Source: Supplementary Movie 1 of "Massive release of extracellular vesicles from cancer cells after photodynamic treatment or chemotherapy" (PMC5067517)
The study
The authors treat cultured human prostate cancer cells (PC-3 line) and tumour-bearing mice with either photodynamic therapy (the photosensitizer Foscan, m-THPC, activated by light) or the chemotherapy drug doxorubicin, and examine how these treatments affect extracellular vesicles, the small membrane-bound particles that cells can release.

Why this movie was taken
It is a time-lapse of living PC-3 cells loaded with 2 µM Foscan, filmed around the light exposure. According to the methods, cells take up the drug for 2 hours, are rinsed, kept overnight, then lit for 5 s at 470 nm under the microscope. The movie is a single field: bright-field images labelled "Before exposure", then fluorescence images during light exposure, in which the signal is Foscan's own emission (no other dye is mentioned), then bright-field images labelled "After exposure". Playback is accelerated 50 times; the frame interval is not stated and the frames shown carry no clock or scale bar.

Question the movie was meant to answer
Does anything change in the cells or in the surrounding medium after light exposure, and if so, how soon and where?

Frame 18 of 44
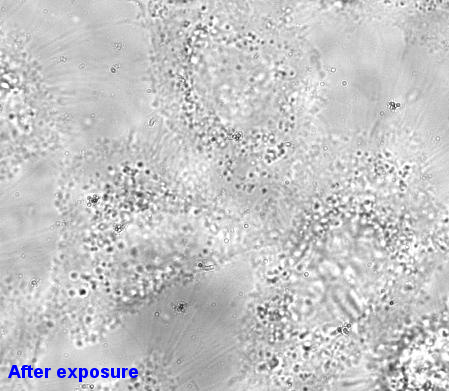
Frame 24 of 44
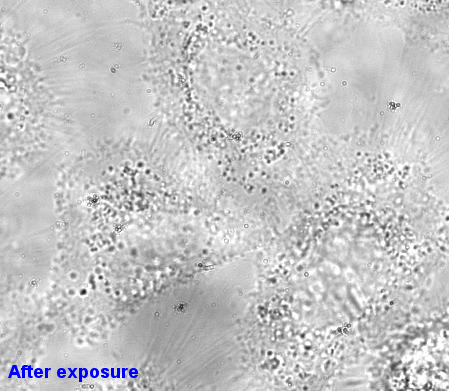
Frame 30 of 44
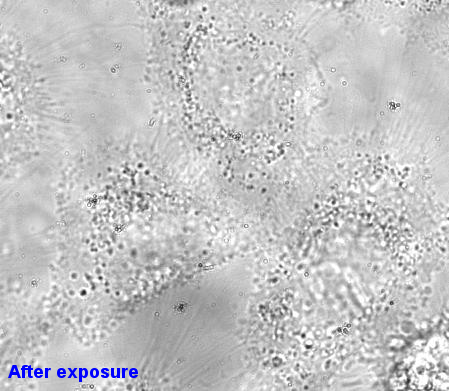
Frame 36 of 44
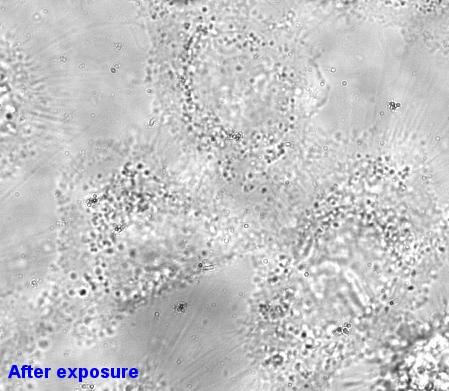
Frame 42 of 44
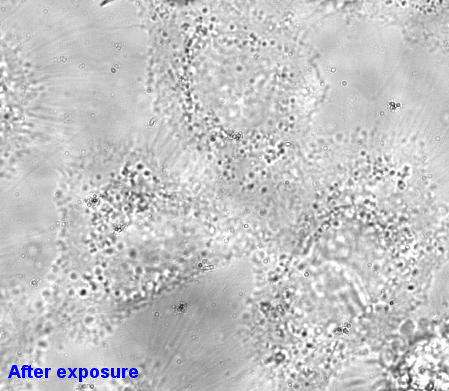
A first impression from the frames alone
Floating discs and spots increase after light, peak, and then decline. Seen: moving, out-of-focus discs, rings and spots are more frequent after light than before, most common up to about frame 31, then fewer. One disc moves over stationary granules for several frames, so it floats free. A few were present before light. Inference: the cells may release a burst of vesicles or fragments rather than a steady stream. The abundance precedes the clear corner-cell blebs, so those blebs cannot be the only source. Stirring, the focus change across the exposure break, or drift from cells outside the field could also raise the count.

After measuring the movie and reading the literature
Floating specks rise after light, no overall decline
After light hits drug-loaded cancer cells, drifting vesicle-like specks become more common around them, as the authors reported, but the later dip is confined mainly to one left-edge region and is not seen across the field.

PC-3 cells carrying the light-activated drug Foscan were filmed in bright field before and after blue light. The first reader saw floating discs increase, peak near frame 31 and decline, and suggested a burst of release. What cannot be tested comes first: there is no unlit, drug-free or refocus-only movie, no membrane dye here, one focal plane and no clock.

The increase is seen. Large-scale moving contrast rose in 3 of 3 thin areas of this one field, exceeding the highest pre-light frame in 20-22 of 27 later frames, and in 15 of 15 area-windows when later windows were cut to the same 12 frames. Galleries show the discs. Against this, fine-scale counts fall after light, probably because granules and fibres move more before it, and blob counts outside the left area do not rise consistently. Faint inserted discs were mostly missed. The excess is already there at frame 18, so its onset lies in an untimed break filled by one repeated image, across which dust jumps about 41 pixels. A few discs preceded light.

The decline is local. In the left area the signal runs 1.76, 2.33, 1.31, 1.37, then climbs again in frames 42-44. Across 38 low-texture tiles, 18 are lower late than early and 20 are not; 4 fall by more than a quarter, mainly adjoining left tiles. Counts over all low-texture areas do not fall. I had thought a few large discs made the peak. That test went against me: deleting the largest disc in every frame leaves the dip, 1.59 to 1.12. Small spots there meanwhile increase. A passing group, a change of height or a local release pulse all remain possible; I favour the first two at about 60%, by inference.

The authors report the rise and mark the discs in Supplementary Fig. 1. Their lit-without-drug and loaded-without-light controls stay near baseline by particle tracking, which favours light-triggered release, although those controls were not filmed. Particles are present in 2 of 2 one-hour movies, but at 0.2 and 0.5 uM rather than 2 uM, so they do not test this time course. The paper's bell curve is against dose, not time.

The nearest other paper I opened shows immediate vesicle shedding in UVA-lit melanocytes. What is left as new is one local dip in one field. The rise is published; a field-wide burst and decline is not supported.

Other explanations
1. Field-wide brief burst, then decline. For: left fall. Against: 18 of 38 tiles lower, about chance; counts elsewhere do not fall. About 5%.
2. Local release pulse by the left-hand or an off-field cell. For: fall is spatially clustered and survives removal of the largest disc. Against: box chosen after the claim, late rebound, no parent membrane traced. About 25% for the left dip.
3. Few single large discs make the peak. Tested and not supported: dip survives their removal. About 10%.
4. Particles change height, so wide rings become small spots. For: left small spots rise while large-scale signal falls. Against: no other focal plane. Overlaps with passage; about 35% as contributor.
5. Refocus, stage shift or stirring at the break causes the rise. For: dust jump and untimed gap, some discs before light. Against: similar sharpness, excess persists to frame 44, published controls (different assay, not filmed). About 20%.
6. Bright-field lamp partly activating the drug. For: more discs from frame 5 than in frames 1-4. Against: tiny numbers, untested. About 5-10%.

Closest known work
Nearest: PMC5067517 (source, opened): same movie; reports the rise. Left as new: only the local left-edge dip, unexplained and from one field. PMC4904274 (opened, passages): UVA causes immediate vesicle shedding from human melanocytes after membrane damage; same rapid light-triggered shedding, but other cell, other light and no photosensitizer; no minute-scale decline in the passages read. PMC7230754 (opened, keyword passages): photodynamic therapy of ovarian cancer cells with another photosensitizer releases vesicles, by its title; no release time course in the passages read. PMC11398502 (search abstract only, not opened): annexin-containing microvesicles after membrane damage; a lead on mechanism.

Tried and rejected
First counting script printed nothing and was replaced. Wide boxes with the dark wedge were rejected because granules and fibres dominate before light. Naive rank p values were replaced by circular shifts. Top-right box is contaminated by cell edges. My earlier explanation, a few single large discs, failed its test. Movie 2 and 3 counts are crowded or coarse. Six literature searches, titles and abstracts only, found no minute-scale decline; my first draft misstated the number of searches.

